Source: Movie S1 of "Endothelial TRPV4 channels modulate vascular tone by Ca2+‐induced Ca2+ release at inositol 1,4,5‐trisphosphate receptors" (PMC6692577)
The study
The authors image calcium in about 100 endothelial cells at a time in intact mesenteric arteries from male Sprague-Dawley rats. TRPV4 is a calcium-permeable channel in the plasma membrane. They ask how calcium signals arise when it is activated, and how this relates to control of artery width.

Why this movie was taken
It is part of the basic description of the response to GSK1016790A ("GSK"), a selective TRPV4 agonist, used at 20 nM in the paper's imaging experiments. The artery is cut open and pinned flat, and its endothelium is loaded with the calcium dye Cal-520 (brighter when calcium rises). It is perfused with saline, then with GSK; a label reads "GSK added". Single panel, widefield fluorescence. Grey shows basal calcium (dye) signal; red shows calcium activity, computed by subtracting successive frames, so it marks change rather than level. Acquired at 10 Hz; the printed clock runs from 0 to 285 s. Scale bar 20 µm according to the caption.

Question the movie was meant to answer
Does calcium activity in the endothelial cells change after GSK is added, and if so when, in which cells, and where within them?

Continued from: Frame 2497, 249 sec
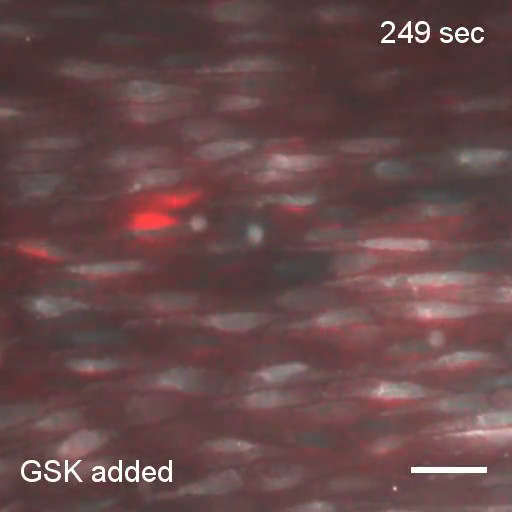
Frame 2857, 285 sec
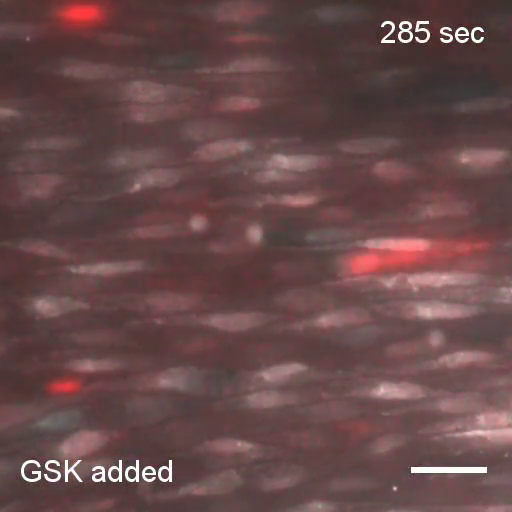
The endothelium is still firing in turns at the end of the movie, 225 seconds after the GSK label, but less than before: only about two to eight cell bodies are active at a time after 255 seconds, against more than twenty near 204. Receptor or store exhaustion, or fading TRPV4 opening, could explain this. So could some cells shifting to a steady high calcium level, which the change signal would not show; in other work from rat mesenteric arteries, GSK first evokes IP3-mediated oscillations and a subset of cells then moves to a sustained rise (PMC11654454). Single cells still repeat: one is active at 255 seconds, quiet at 261 and 267, and active again at 273, while another near the field's edge is active at 255 and 279.

Waves still travel and link neighbours. From 257 to 261 one runs about 25 µm along the sheet. A bright slender cell fires at 276 to 278, and activity leaves its end into a dim cell by 279, crossing about 30 µm at 4 to 5 µm per second before fading at 283. This favours renewed release carried from one cell to the next, probably through gap junctions. A new wave then grows beside the slender cell, spanning about 39 µm by 285. No front crosses the sheet.

The faint rims at 249 fade by about 252 to 255, supporting brief tissue movement.

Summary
Endothelial cells hold cytosolic calcium low against steep gradients from outside and from the endoplasmic reticulum. GSK opens TRPV4, letting calcium in; that entry probably triggers IP3-receptor release, and pumps then restore the low level. In saline the sheet was nearly quiet: one edge site pulsed every few seconds and one dim cell fired at 15 seconds, without spread. After the label at 60 seconds, the first strong new event came at 86 to 88, then weaker scattered rises, some recurring at one site. Short-range spread appeared at 103 to 107 and 118 to 120, clear waves at 170 to 174, and by 176 at least seven cells were active at once. Activity peaked near 195 to 204, when more than twenty cell bodies were active together, came in bouts (about 196, 204, 220 and 241 seconds), and fell to about two to eight bodies after 255. Waves mostly ran at 4 to 9 µm per second, with calcium falling behind them. No front crossed the whole sheet. The speeds and sustained fronts favour renewed store release over diffusion, but neither TRPV4 nor IP3 receptors were blocked here.

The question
Yes: calcium activity rises after GSK, from two weak spontaneous sites to most of the sheet. The movie answers this clearly for timing and pattern, but only partly for cause and fine location. The first minute gives the baseline; 86 to 90 seconds the first new events; 103 to 140 scattered events with some short spread; 170 to 176 many active cells and waves; 195 to 204 the peak. Nearly all the cell bodies I could follow fired at least once, unequally and at different times, and one part of the sheet fired about half as often. Events begin as patches, sometimes at a cell end, and may spread along the cell and into a neighbour. In the companion washout movie activity fades over minutes as GSK is removed, which supports dependence on the agonist; without vehicle or TRPV4 blocker, one field cannot prove action through TRPV4. The grey layer is a fixed picture and the other signal marks change, so a steady calcium rise would go unseen. Distances use the caption's 20 µm bar; in the washout movie cells of equal size carry a bar twice as long under the same caption, so absolute sizes and speeds are uncertain.

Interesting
First, cells fire repeatedly, often 11 to 26 seconds apart, yet the number active rises and falls in bouts larger than chance alignment of independent cells. Activity is similar between close neighbours and unrelated beyond about 50 µm, so local spread may build the bouts. Store refilling and receptor recovery could set each cell's pace. I am confident of the repeats, less of the mechanism. Compare intervals per cell, then deplete stores or block IP3 receptors.

Second, activity passes to neighbours (118 to 120, 216 to 222, 276 to 283 seconds) yet stops within small groups. Gap junctions may carry a signal too weak to ignite every cell. My confidence is moderate, since borders are unresolved here, although the companion movie with outlined cells shows a wave crossing four. Trigger one cell by photo-releasing IP3 and remove connexins genetically; the usual blockers carbenoxolone and glycyrrhetinic acid suppress IP3-evoked release itself (PMC9328419).

Third, some sites fire again and again. One active once before GSK fired several times after it, and one near a cell end fired six times between 97 and 140 seconds. Spontaneous sites in this endothelium come from IP3 receptors, not TRPV channels (PMC6341391), so GSK may be priming existing release sites. My confidence is low, because only two such sites were active beforehand, and the other fell silent for nearly a minute after GSK. Map sites before and after GSK in many fields, then stain for both proteins.

